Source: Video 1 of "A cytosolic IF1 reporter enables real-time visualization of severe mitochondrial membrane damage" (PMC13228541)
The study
The authors wound the epidermis of living, immobilised adult C. elegans, mostly with a UV laser, and film what happens to the mitochondria, using fluorescent markers for different mitochondrial compartments.

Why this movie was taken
It is part of the basic description of how epidermal mitochondria respond to a laser wound. The worm carries Pcol-19-mito::GFP (strain zjuSi197), which labels the mitochondrial matrix in the epidermis, and was fed TMRE, a dye that reports mitochondrial membrane potential. Top left: mito::GFP (green). Top right: TMRE (magenta). Bottom left: the two merged (overlap looks white), with the clock and scale bar. Bottom right: empty. Spinning-disk confocal, single plane, 1 frame per second; the clock (read as min:s) runs from -00:01 to 04:59, and the methods say one frame was taken before wounding. Scale bar 10 µm. The wound site is not marked in the two frames checked.

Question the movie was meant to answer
Do the shape of the mitochondria, the matrix marker and the membrane potential signal change after a laser wound, and if so where and when?

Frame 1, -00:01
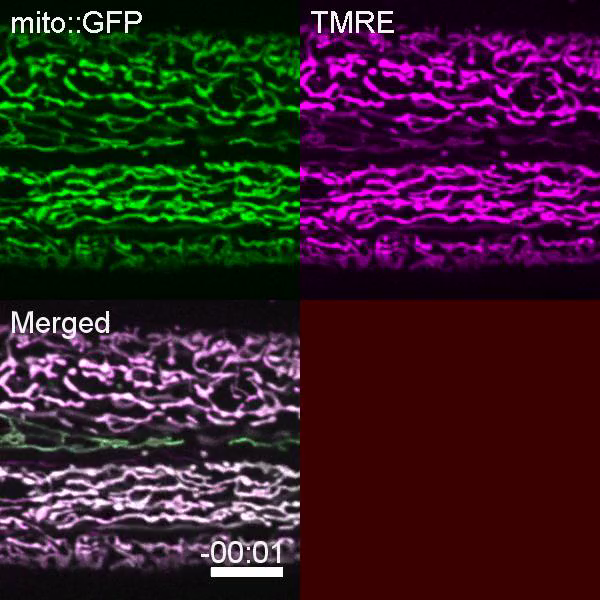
The adult worm's epidermis is dominated by hyp7, a large syncytium whose thin cytoplasm underlies the cuticle and holds many mitochondria. Respiration pumps protons out of the matrix, creating the inside-negative potential that drives ATP synthesis and calcium uptake. TMRE, a cation, accumulates in response to this potential, whereas mito::GFP marks the matrix itself. Comparing them can help separate depolarisation from loss or displacement of mitochondria. Other work shows that epidermal wounding raises calcium and can fragment mitochondria; the laser will test where and how quickly structure, matrix and potential change here, in cytoplasm without cell borders to confine a signal.

Before wounding, the epidermis looks intact and energised: most mitochondria are long, smooth or branched tubules that retain both GFP and strong TMRE. They run largely along the body axis on one side of the mid-lateral strip and form a looser network on the other, curving around dark spaces that may be nuclei or other organelles. In the narrow strip between, probably the seam, thin mitochondria carry GFP but little TMRE. Their potential may be lower, or that tissue may load less dye, so each region needs its own baseline. Finer networks toward the body edges probably lie in thin epidermis over muscle.

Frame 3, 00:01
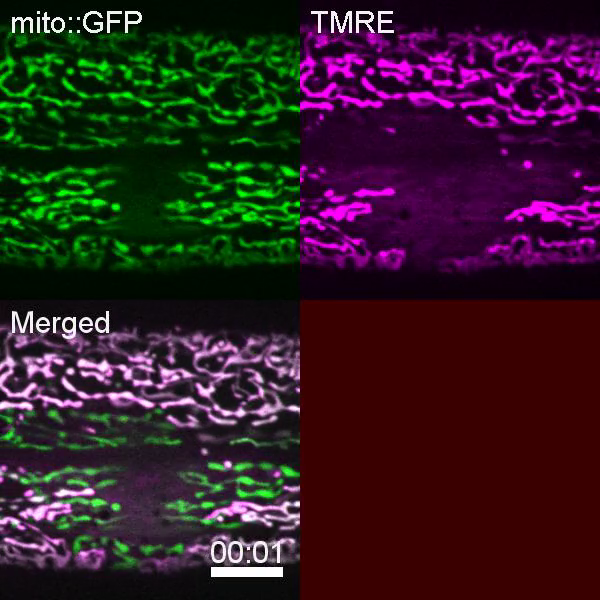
The wound has depolarised a large group of mitochondria within about a second, well beyond the part of hyp7 that was hit. At 00:00 matrix GFP is missing from a gap about 6 µm long in the axially aligned network, replaced by a faint haze. Matrix release from ruptured mitochondria would explain this, though bleaching may contribute. Beyond the gap, over 15 µm or more along the body axis, many tubules keep GFP but lose TMRE, so they are present but de-energised, and their dye has probably spilled into the diffuse cytoplasmic signal. A few tubules still faint at 00:00 are blank by 00:01, when several also look shorter and beaded: potential falls before shape changes.

The loss is selective. Bright tubules lie beside blank ones, and most of hyp7 across the seam stays energised. Membrane continuity could make each connected tubule fail as a unit; a calcium-triggered permeability transition is another possibility. The seam-like strip also loses its weak TMRE over much of its length, so that signal was probably real potential.

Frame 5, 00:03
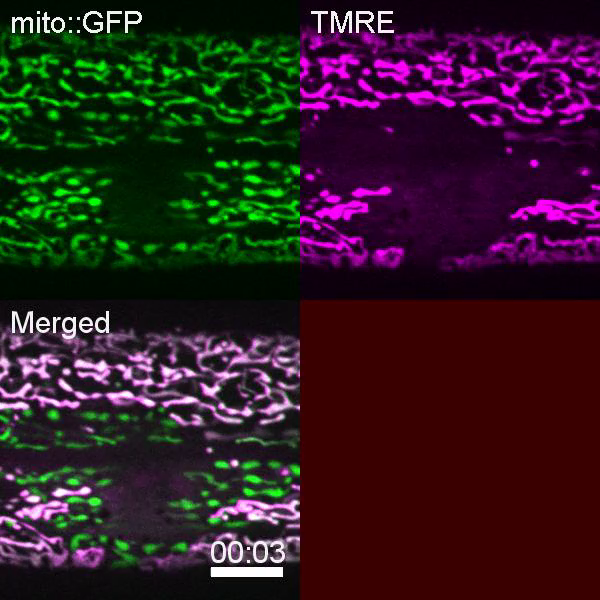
The depolarised mitochondria are now changing shape while the boundary of potential loss holds. In hyp7 on both sides of the gap, TMRE-negative tubules shorten and thicken into ovals and beads, and one bent tubule loses the bridge between its two arms by 00:03. TMRE-positive tubules beside them stay long and branched, so rounding first follows each mitochondrion's own depolarisation. Water entry after inner-membrane permeabilisation could cause this swelling and pinching within seconds; in this tissue wound-induced fragmentation does not require the dynamin DRP-1 (PMC7044169). These mitochondria still retain GFP, so most have not lost their matrix. An exception is a bead at the gap edge, which fades between 00:01 and 00:02, through delayed rupture or movement out of plane.

The tissue itself is also stretching: mitochondria on the two sides of the wound move apart along the body axis, by about 6% of their separation by 00:03, far across the seam as well as next to the gap. So uniform a strain suggests that the body segment lengthens, perhaps as muscle or internal pressure relaxes, rather than the hole gaping open.

Thin seam-like tubules also lack TMRE but change less, so depolarisation alone may not set the pace. The diffuse haze fades as released dye and protein disperse or leak out.

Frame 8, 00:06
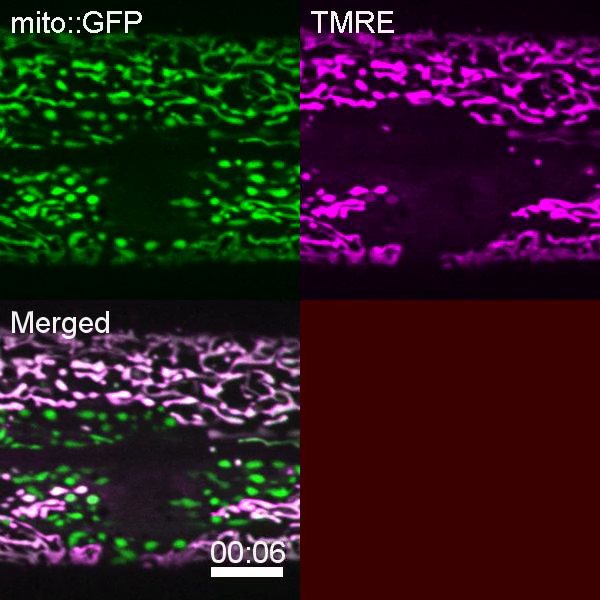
Some depolarised mitochondria are beginning to recover potential. Two rounded, GFP-filled beads beside the gap, left when one depolarised tubule pinched apart between about 00:02 and 00:04, are blank for TMRE until 00:05 and show weak signal together at 00:06. Their inner membranes must have resealed enough for respiration to rebuild a gradient and draw dye back in, which favours a transient permeability opening over irreversible rupture. The shared timing suggests that sister fragments inherit the same lesion or keep an unresolved membrane bridge. Most of their neighbours remain blank.

Shape change is now reaching energised mitochondria too. A TMRE-positive dumbbell near these beads thins at its bridge until its two ends look separate, and long tubules along the far side of the seam become constricted and beaded while keeping TMRE. This weakens the earlier view that rounding simply follows each mitochondrion's depolarisation: a slower cytoplasmic signal may add to swelling. Calcium acting through MIRO-1 is a good candidate, since fragmentation spreads poorly without either in other wounded worms (PMC7044169).

Close to the wound, thin seam-like tubules facing the gap lose GFP by about 00:05, and a wavy tubule at its edge fades, through delayed matrix leakage or movement out of plane. Axial stretch reaches about 9%.

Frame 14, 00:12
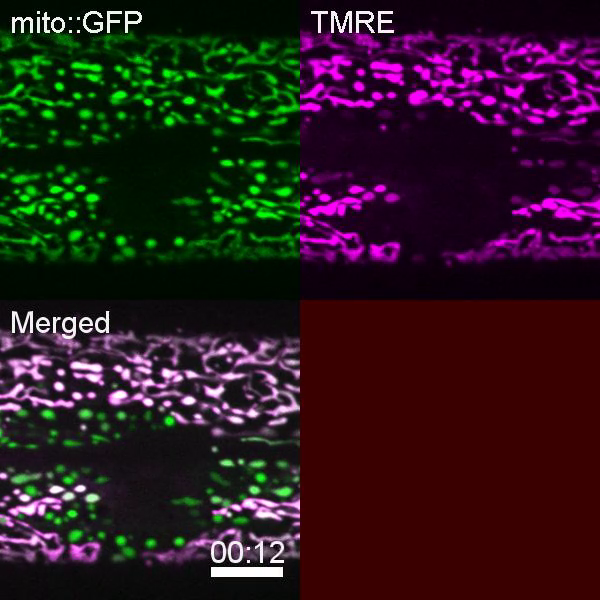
Recovery of potential is spreading through the damaged hyp7. The two sister beads that began recovering at 00:06 brighten in TMRE over a few seconds and approach their energised neighbours by 00:12. Across the gap, several GFP-filled ovals regain weak TMRE from about 00:11, and a few beads on the far side of the seam follow. Recovery doesn't simply sweep inward from undamaged cytoplasm, as the first two sat right at the gap edge. Each organelle, or each set of sister fragments, probably reseals on its own schedule, although dye uptake lags the true potential. Other beads bordering the gap remain blank.

The recovering mitochondria stay round, so regaining potential doesn't quickly restore tubules. Energised tubules along the far side of the seam meanwhile resolve further into separate spheres that keep TMRE, supporting fission or constriction without sustained depolarisation.

Within the gap, the haze and some faint GFP remnants disappear, but a spindle-shaped, TMRE-negative mitochondrion persists. No labelled mitochondria have entered it; organelles stripped of both matrix marker and potential would not show. The axial stretch of the tissue slows, at about 11%, so it adds under 1 µm to a gap now 9 to 10 µm long.

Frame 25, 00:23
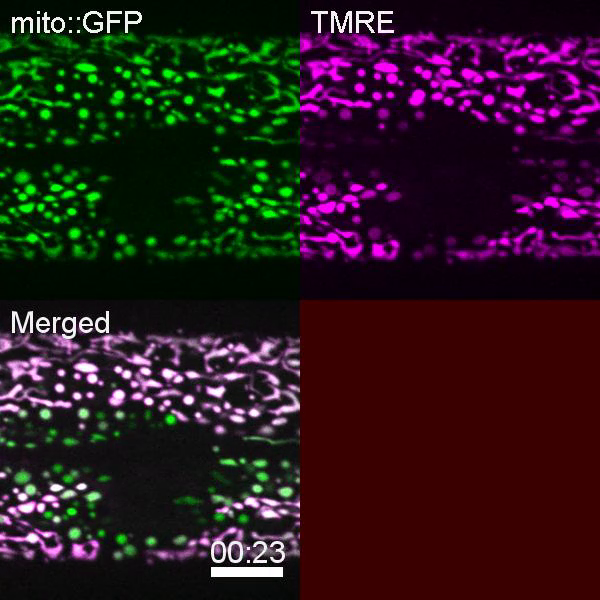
Recovery of potential is now reaching most sectors around the wound, but it remains uneven. GFP-filled spheres along the far side of the seam and near the body edge, blank or barely stained at 00:12, gain weak TMRE, and ovals across the gap brighten slowly. Most stay dimmer than their energised neighbours, perhaps because resealed membranes have only partly rebuilt their gradient or dye uptake lags. Recovery may also be unstable: one of the two earliest recovering beads dims slightly. A GFP-bright bead at the gap's far edge stays blank beside energised mitochondria, so proximity doesn't set the timing.

Energised mitochondria keep rounding. Two parallel rods across the seam shorten into a thick oval and a sphere, and tubules near the gap contract into separate ovals, all retaining TMRE. That strengthens the case for a slower cytoplasmic signal, with calcium or osmotic swelling as candidates. Networks toward the far body edge stay more tubular, consistent with a local response. The gap remains unfilled, its spindle-shaped mitochondrion still TMRE-negative.

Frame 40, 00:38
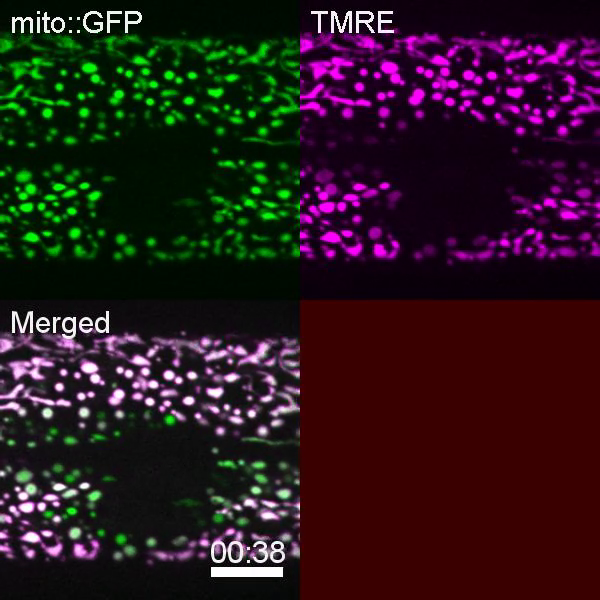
Fragmentation is now spreading into energised hyp7 that had stayed tubular. The looped mitochondria near the body edge closest to the gap break into rods and beads, and the long curved tubules around a dark space on the far side of the seam become discontinuous, all retaining TMRE. The tubules I read at 00:23 as evidence for a local response were at least partly just delayed. That lag fits a signal spreading through shared cytoplasm, probably calcium acting through MIRO-1 as in other wounded worms (PMC7044169), although slow osmotic swelling or strain from the tissue's axial stretch, steady at about 12%, could contribute. Some long tubules far from the gap persist, as does a thin seam-like one.

Recovery and failure now coexist. The row of spheres along the far side of the seam brightens clearly in TMRE, yet the GFP-bright bead at its gap-facing end remains blank. One of the two sister beads at the gap edge has sunk to roughly half its peak TMRE while the other holds and both keep GFP, so resealing can be unstable. The spindle inside the gap loses almost half its GFP without regaining potential; because beads at the gap margin keep theirs, matrix leakage or movement out of plane is likelier than bleaching. The gap stays unfilled.

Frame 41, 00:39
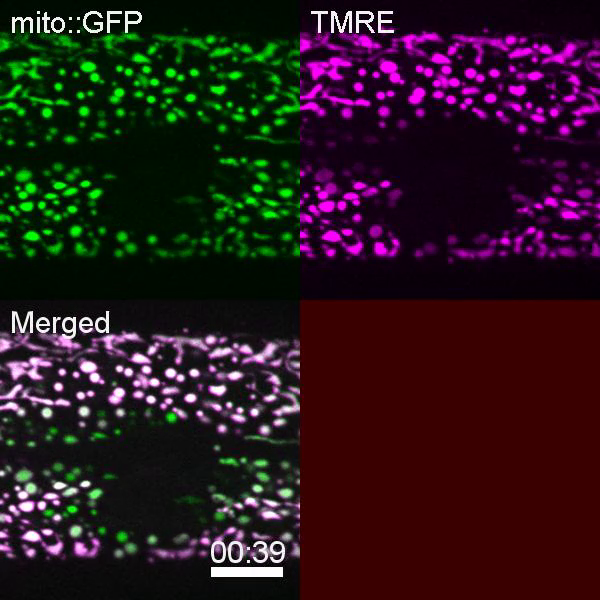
The epidermis holds its state over this second: no mitochondrion clearly divides, recovers or loses potential. Mitochondria around the gap, including the faint spindle within it, shift across the body by a few tenths of a micrometre in one direction, and slightly apart along it on the two sides of the gap, while keeping their shapes and neighbours. The body segment is therefore re-lengthening a little after a brief shortening around 00:38, a small body movement rather than organelle transport or wound closure.

The mixed energetic state survives from one second to the next. The GFP-bright bead at the gap's far edge remains blank for TMRE beside energised spheres, and partly recovered ovals stay dim. Both fission and rebuilding of potential are now slow compared with the initial depolarisation, which took about a second. The gap has not begun to refill. Such small movements could also tilt mitochondria out of the single plane, so a faint mitochondrion should fade over many frames before I read it as matrix loss.

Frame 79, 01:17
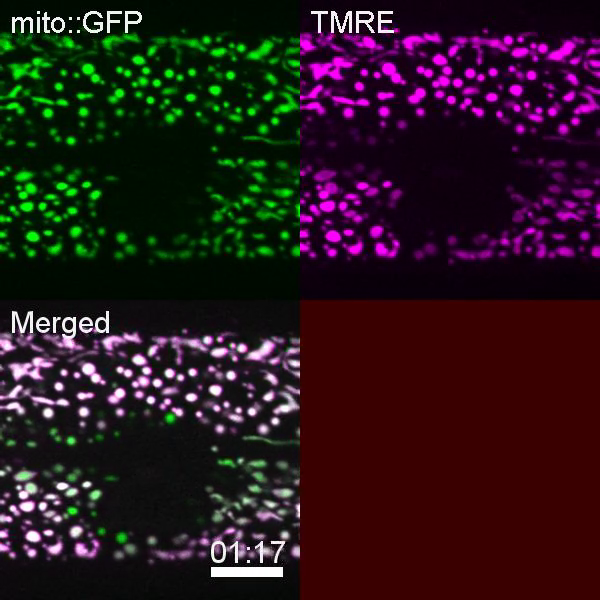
Potential recovery continues in hyp7, but the sectors now behave differently. On one side of the gap, rounded mitochondria that were dim in TMRE brighten steadily, including a large bead near the body edge and members of the row beyond the seam, whose GFP hardly changes. Several GFP-bright beads, among them the one at the gap's far edge, remain blank after more than a minute, so the permeability change may be lasting in these.

On the opposite side, blank ovals gain some TMRE, but GFP and TMRE of the field as a whole dim together by about a fifth, so this part of the tissue has probably tilted partly out of plane and the dimming is not depolarisation. Thin, angled and branched profiles also appear at the gap edge, mostly from about 00:45 to 00:58. The same tilt could have revealed them; fusion could also begin rebuilding tubules, but no merger is resolved.

Elsewhere, most spheres persist and fragmentation has slowed. The spindle fades gradually and is gone by about 01:04, through matrix leakage or plane loss, leaving a gap about 12 to 13 µm long without label.

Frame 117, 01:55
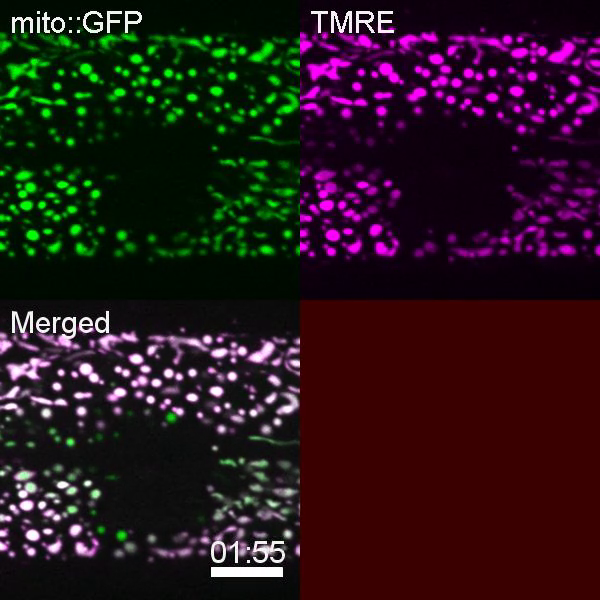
The damaged epidermis has settled into a slow phase in which most mitochondria hold the shape and potential they had at 01:17. The clearest change is a late recovery. In hyp7 beside the gap, one GFP-bright bead that was blank for TMRE gains signal gradually from about 01:20, at unchanged GFP. Its inner membrane probably resealed enough for respiration to rebuild a gradient. I suggested that the permeability change might be lasting in such beads, but a minute without potential doesn't prove permanent failure. Even so, the bead at the gap's far edge and another near the body edge keep much of their GFP and remain blank, so matrix retention doesn't guarantee recovery.

Across the gap, the angled and branched profiles keep intermediate TMRE without building an obvious network, which gives no further support to fusion. Energised spheres also stay round, so restored potential alone isn't enough to rebuild tubules within two minutes. The gap hasn't narrowed or gained labelled mitochondria, and the tissue stays about 12% longer than before wounding.

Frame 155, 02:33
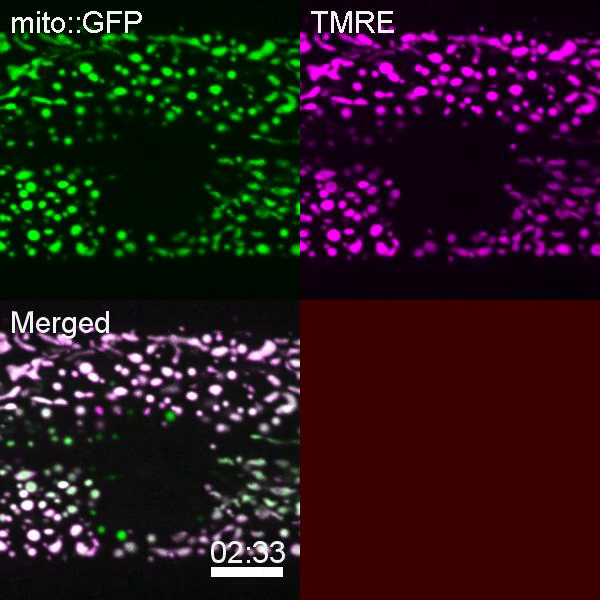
Late recovery now includes mitochondria that carry little matrix GFP. In hyp7 on the far side of the seam, at the gap margin, two faint-GFP beads, one blank for TMRE and the other dim at 01:55, gain it almost together from about 02:00 and are TMRE-rich by 02:33. Their GFP stays low, so a focal shift is unlikely and the potential itself has probably been rebuilt. The blank one still held clear GFP a few seconds after wounding and lost it progressively over the next minute and a half. Laser bleaching would have been immediate, so slow matrix leakage followed by resealing fits best for it.

Conversely, the GFP-bright beads at the gap's far edge and near the body edge still lack TMRE. Matrix GFP content and energetic recovery are thus uncoupled in both directions.

Elsewhere, spheres stay round and the angled profiles across the gap neither join nor lengthen clearly. The gap, about 15 µm along the body axis, gains no labelled mitochondria. It need not be empty: in another worm from this study, outer-membrane TOMM-20 remains where matrix GFP is gone.

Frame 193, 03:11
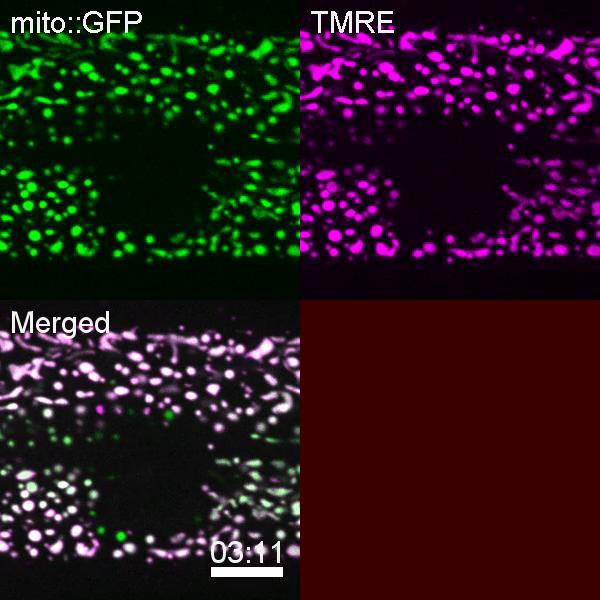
The wounded body segment is slowly shortening again. Mitochondria on the two sides of the gap converge by a few tenths of a micrometre, but so does the tissue far across the seam, losing about 2 percentage points of its axial stretch since 02:33. This looks like the body regaining length control rather than local wound closure.

The strip of hyp7 between the gap and the nearby body edge seems to gain potential, but its rounded mitochondria brighten by about half in GFP and TMRE alike, so they have mainly moved into plane. Real recovery does continue in the late-recovering bead beside the gap, whose TMRE rises by about a quarter at steady GFP, and one GFP-poor bead beyond the seam gains slightly more TMRE, so its respiration probably persists.

Just beside the strip, the GFP-bright bead near the body edge stays blank, as does the one at the gap's far edge, which is losing some GFP. Neighbours sharing the same cytoplasm therefore still differ, which points to damage within each organelle, such as an unsealed inner membrane or lost respiratory function. Spheres around the gap stay round, the profiles across it rebuild no visible network, and no labelled mitochondria enter it.

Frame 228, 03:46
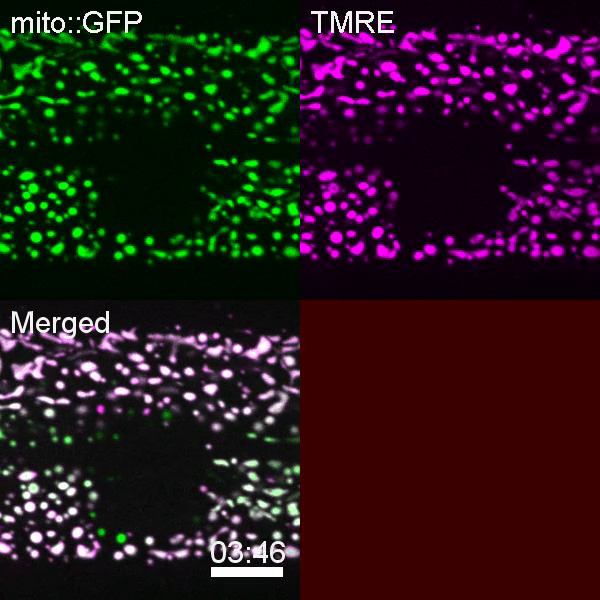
The wounded epidermis largely holds its energetic state while the body segment keeps shortening, to about 7 to 8% beyond its pre-wound length. One persistently depolarised mitochondrion seems to lose its matrix contents: the bead at the gap's far edge, blank for TMRE since early in the movie, fades unevenly in GFP to a dim spot by 03:46 without regaining potential. Slow leakage through an unsealed inner membrane would fit. However, an energised bead in the same row dims by about a quarter in GFP and TMRE together, so parts of this row are leaving the plane and a focal shift may explain much of the fading. Across the gap both markers brighten as that tissue comes back into plane. The other blank bead, near the body edge, stays GFP-bright, so prolonged depolarisation doesn't commit every mitochondrion to matrix loss on the same schedule.

One faint-GFP, TMRE-rich bead beyond the seam keeps its potential, so its late recovery has lasted. Spheres remain round, the angled profiles build no clear network, and no labelled mitochondria enter the gap, so neither tubule rebuilding nor repopulation is evident nearly four minutes after wounding.

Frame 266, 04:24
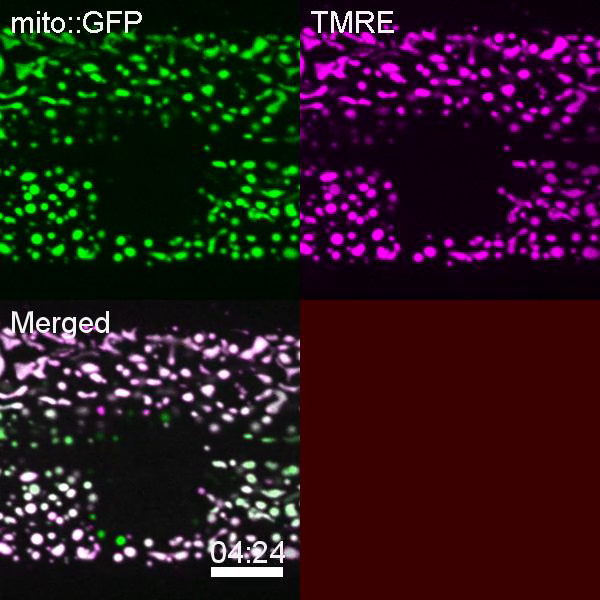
The wounded epidermis stays in its slow phase, and its mixed energetic state persists. The GFP-bright bead in hyp7 near the body edge has gone more than four minutes without TMRE, and smaller depolarised beads next to it also stay blank, while energised spheres around them keep their potential. The TMRE-rich, GFP-poor bead beyond the seam holds its charge too, so its inner membrane remains sealed despite little matrix marker.

The depolarised bead at the gap's far edge remains a dim GFP spot with no further loss. Its earlier fading therefore may not have been steady matrix leakage, and a focal shift becomes more likely.

Spheres stay round and the angled profiles neither join nor extend, so any fusion is too slow to show here. Mitochondria on the two sides of the gap shift slightly toward each other, by a few tenths of a micrometre at most. Tissue far from the gap contracts in proportion, leaving about 6% of the axial stretch, so this is the body segment returning toward its original length rather than wound closure; no labelled mitochondria enter the gap.

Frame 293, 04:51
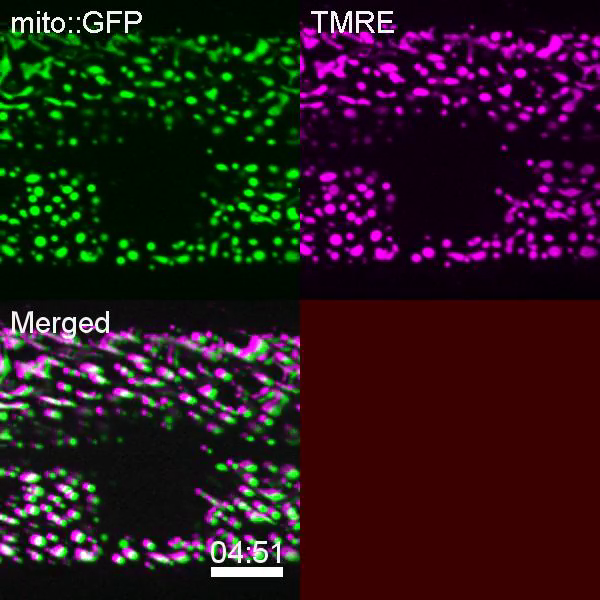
One recovered mitochondrion abruptly loses its potential again. In hyp7 across the gap, beside the seam, an oval that was depolarised just after wounding and had slowly regained strong TMRE goes blank within about three seconds, at 04:46 to 04:48, while keeping its GFP. Neighbours a micrometre or two away stay energised. Its inner membrane has probably reopened, so recovery need not be final, and failure can strike one organelle long after the wound.

Others keep their earlier status: the GFP-bright bead near the body edge stays blank, and the GFP-poor bead beyond the seam keeps its potential. The dim bead at the gap's far edge has regained some GFP, which argues against continuous matrix leakage there and favours a focal shift.

At 04:51 the two marker sets separate by about 0.85 µm across the whole field, in opposite directions and with shapes intact. This is probably body movement between exposures, or misalignment, not matrix leaving energised mitochondria.

Most mitochondria around the gap are energised but still round, so potential has recovered faster than morphology; after needle wounds, epidermal networks take up to 24 hours to return (PMC7044169). No labelled mitochondria enter the gap, and about 5% axial stretch remains.

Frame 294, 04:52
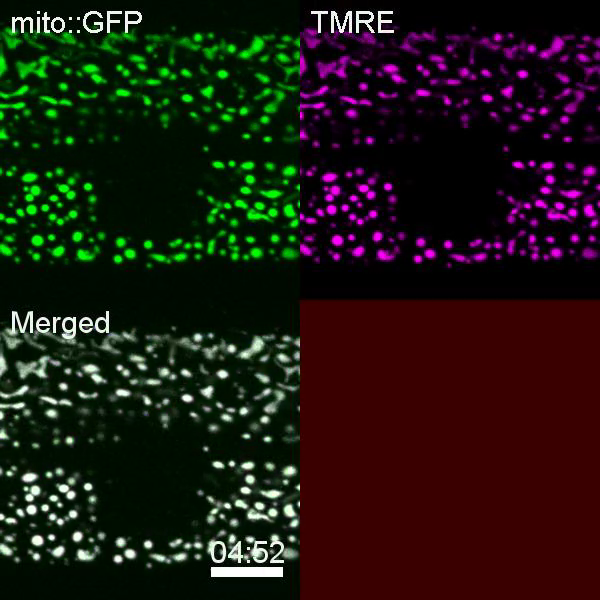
The wounded epidermis shows no structural change. At 04:52 GFP-labelled mitochondria are back within about 0.1 µm of their 04:50 positions, so the displacement at 04:51 was a brief excursion rather than a rearrangement. Spheres stay round and no labelled mitochondria enter the gap.

The apparent energetic change is not physiological. Within one second, the bead near the body edge that lacked TMRE for over four minutes and the oval that collapsed at 04:46 to 04:48 both match their neighbours, while TMRE-rich, GFP-poor mitochondria at the gap margin dim to their GFP level and strongly stained networks by the far body edge weaken too. Independent organelles, some recovering over tens of seconds and others never, wouldn't simultaneously reach a potential proportional to their matrix GFP. The TMRE image here matches the GFP image feature for feature, so it almost certainly carries GFP signal through a channel or processing error, and potential can't be judged in this frame; the mixed state at 04:51 remains the last reliable reading.

